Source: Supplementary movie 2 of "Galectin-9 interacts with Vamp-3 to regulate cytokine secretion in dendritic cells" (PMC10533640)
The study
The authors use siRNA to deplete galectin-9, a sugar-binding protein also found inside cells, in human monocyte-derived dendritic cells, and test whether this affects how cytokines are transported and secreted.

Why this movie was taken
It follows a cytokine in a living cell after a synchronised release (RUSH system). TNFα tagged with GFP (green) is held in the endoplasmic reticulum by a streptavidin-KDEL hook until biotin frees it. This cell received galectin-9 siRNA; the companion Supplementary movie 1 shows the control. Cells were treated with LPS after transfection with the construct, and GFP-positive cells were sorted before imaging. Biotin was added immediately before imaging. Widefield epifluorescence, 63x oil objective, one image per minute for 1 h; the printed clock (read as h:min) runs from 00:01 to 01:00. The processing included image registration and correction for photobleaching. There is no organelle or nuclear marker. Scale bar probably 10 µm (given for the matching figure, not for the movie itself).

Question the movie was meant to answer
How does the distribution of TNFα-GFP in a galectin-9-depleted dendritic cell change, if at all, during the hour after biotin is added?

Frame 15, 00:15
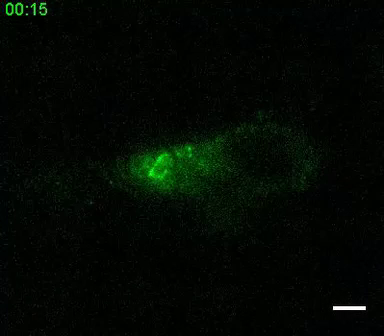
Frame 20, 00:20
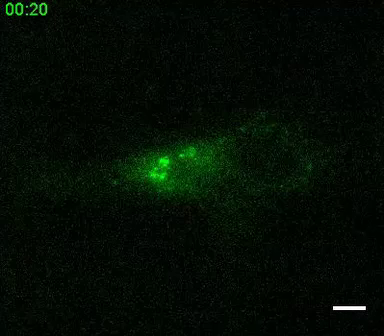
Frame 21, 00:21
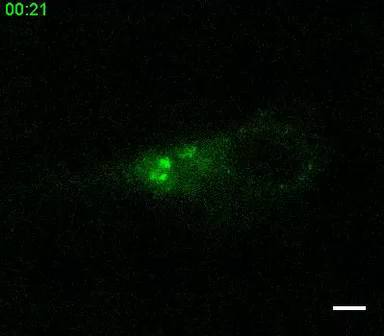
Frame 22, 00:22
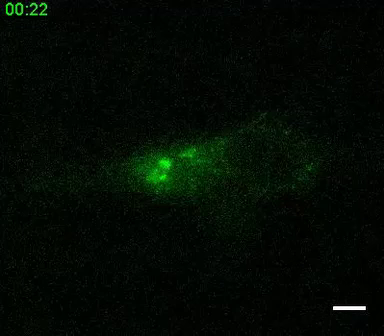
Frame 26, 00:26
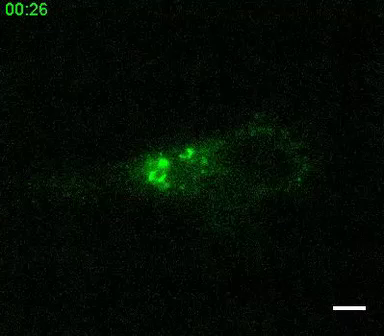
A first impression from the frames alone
Part of the loop condenses into a round body while its neighbour stays ribbon-like. Seen: an open loop at 11 to 16 minutes gives way by 20 to 24 minutes to a thick upper element. By about 33 to 46 minutes that element is a compact, nearly round body about 3 µm across (if the scale bar is 10 µm), while the element beneath it stays a folded V. The two keep a nearly fixed spacing. The notes treat both as one stable compartment, but their forms diverge. Inference: the round body could be a swollen TGN or endosomal compartment, condensed or aggregated TNFα-GFP, or a ribbon seen end-on, while the V is ordinary Golgi. If so, cargo may be held at a specific post-Golgi or TGN step.

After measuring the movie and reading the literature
Part of a Golgi loop becomes round
In the one galectin-9-depleted cell filmed, part of a loop of fluorescent cytokine near the nucleus becomes a round spot beside a still-folded piece, but the single-plane movie has no marker to show whether that spot is a separate compartment, and smaller round spots also occur in the one control cell.

What cannot be tested comes first: one depleted cell, one focal plane, no organelle marker, no FRAP. The identity of the round body, and any role of galectin-9 in it, are untested.

What is seen, in 1 of 1 depleted cell: TNFα-GFP gathers beside the nucleus as an open loop. Its upper strand is about twice as long as wide at 12-16 min, thickens and separates at 17-20, and is then nearly round, aspect ratio 1.1-1.35, about 2.5-3 µm wide after 31 min. Beside it the lower piece keeps two arms, 4.4-5.0 µm away at 31-50 min. The reader's observation holds.

Limits: the grey scale shifts at 30-31 min, so the apparent shrinkage there is mostly display. Sharpness varies too. Blur alone does not make the pattern, since the blurred early loop never gives a round body next to a sharp V. I first read the body's calm during a focus dip at 32 as a different height; its sharpness in fact follows the V, weakly (r = 0.58, a third of the size), so a thick object in the same plane would do as well.

Evidence on meaning is mixed. For an ordinary reshaped Golgi: the body forms in place, and its signal relative to the V is steady from 23 to 46 min whatever background is used. The 1 control cell, which empties its Golgi, also has round spots, one detected as round in 19 of 29 frames. Against: those spots are smaller (2.4-7.7 against 9.1-10.7 µm²), already separate when first seen, and the control is saturated; the change itself was seen in 0 of 1 control. The body also outlasts the V after 47 min, but V, bar and cell edge lose sharpness then. A membrane-only swollen sphere is unlikely, because a simulated shell shows a central dip and the body does not.

The paper prints this cell in Fig. 5B, where the round spot can be made out, and in the passages read discusses only Golgi retention, backed by GM130 overlap in fixed cells. Cargo pooling in the late Golgi (PMC12508209) and a collapsed or fragmented Golgi with delayed TNF exit after Rab6 loss (PMC3578815) are known. What remains new is a shape detail in one cell.

Verdict: real shape change, cause unknown. Ordinary Golgi/TGN reshaping is most likely (about 65%); a distinct long-lived retention body is possible (about 8%). Z-stacks with GM130 and TGN46, FRAP, and a count over many cells of both kinds would decide.

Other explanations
1. Distinct TGN or recycling-endosome retention domain caused by galectin-9 loss: about 15%. For: paper reports TNFα retained at the Golgi and Vamp-3 in GM130 areas after depletion; late rise of body/V ratio. Against: constant share 23-46; round spots in the control; no marker; one cell. A swollen sphere with cargo only in its membrane is disfavoured: in a simple blur model a 2.6-3.0 µm shell gives a centre at 0.53-0.57 of peak (0.64-0.68 after clipping), whereas the measured profile peaks at the centre. That model is rough and does not exclude a filled or tubule-packed body.
2. Condensed or aggregated TNFα-GFP: about 8%. For: solid, bright, persistent. Against: signal falls in step with the V to 46; mobility untested.
3. Defocus or display artefact alone: about 10%. For: display step at 30-31, soft frames 17-22 and after 48. Against: blurring the 12-16 loop by up to 4 px leaves the strand at AR 1.28 and merges it with the lower loop, while the real V is sharp beside a round body; body is round before and after the step.
4. Unrelated object moving in: about 2%. Against: grows in place from the loop.

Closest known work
Nearest: PMC10533640 (source, opened): same cell printed, same Golgi retention. Left over: only the unremarked change of one part of the loop to a round shape, in one cell.
PMC12508209 (opened, passages): synchronised cargoes, including RUSH, concentrate in the TGN before exit in normal cells. Same: late-Golgi cargo pool. Differs: other cargoes and cells, EM and markers, no round-versus-ribbon divergence in passages read.
PMC3578815 (opened, passages): Rab6 loss in macrophages gives collapsed, often fragmented Golgi and delayed TNF exit. Same: reshaped Golgi with TNF retained. Differs: long stacks without dilatation by EM, other protein; morphology from GM130 staining and EM.
PMC13408501 (opened, passages): Golgi-associated recycling endosomes expand while taking up GPI-AP; TNFα stated not to enter them. Different cell type.
PMC11811055 (opened, passages): optically released TNFα fills the Golgi by 10 min, mostly leaves within 50 min; no round body in passages read.

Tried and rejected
Shrinkage from 4 to 3 µm as condensation: mostly the display step at 30-31 plus clipping. Selective late retention: body/V ratio does rise after 47 for every background choice, but together with lost sharpness, so left open, not claimed. Body at another height: weaker than first thought, since its sharpness follows the V at r = 0.58. Control spot of the same size: withdrawn; Gaussian fits gave 2.5-2.7 µm at 27-29 with 10-19 saturated pixels, but at a common relative threshold it is smaller, and its fits are irregular (AR up to 2.0 at 32). Blur alone: does not reproduce the pattern. Hollow sphere: disfavoured by a shell simulation that would show a central dip (a check against). Searches gave no direct match for a round TNF-retaining Golgi body.

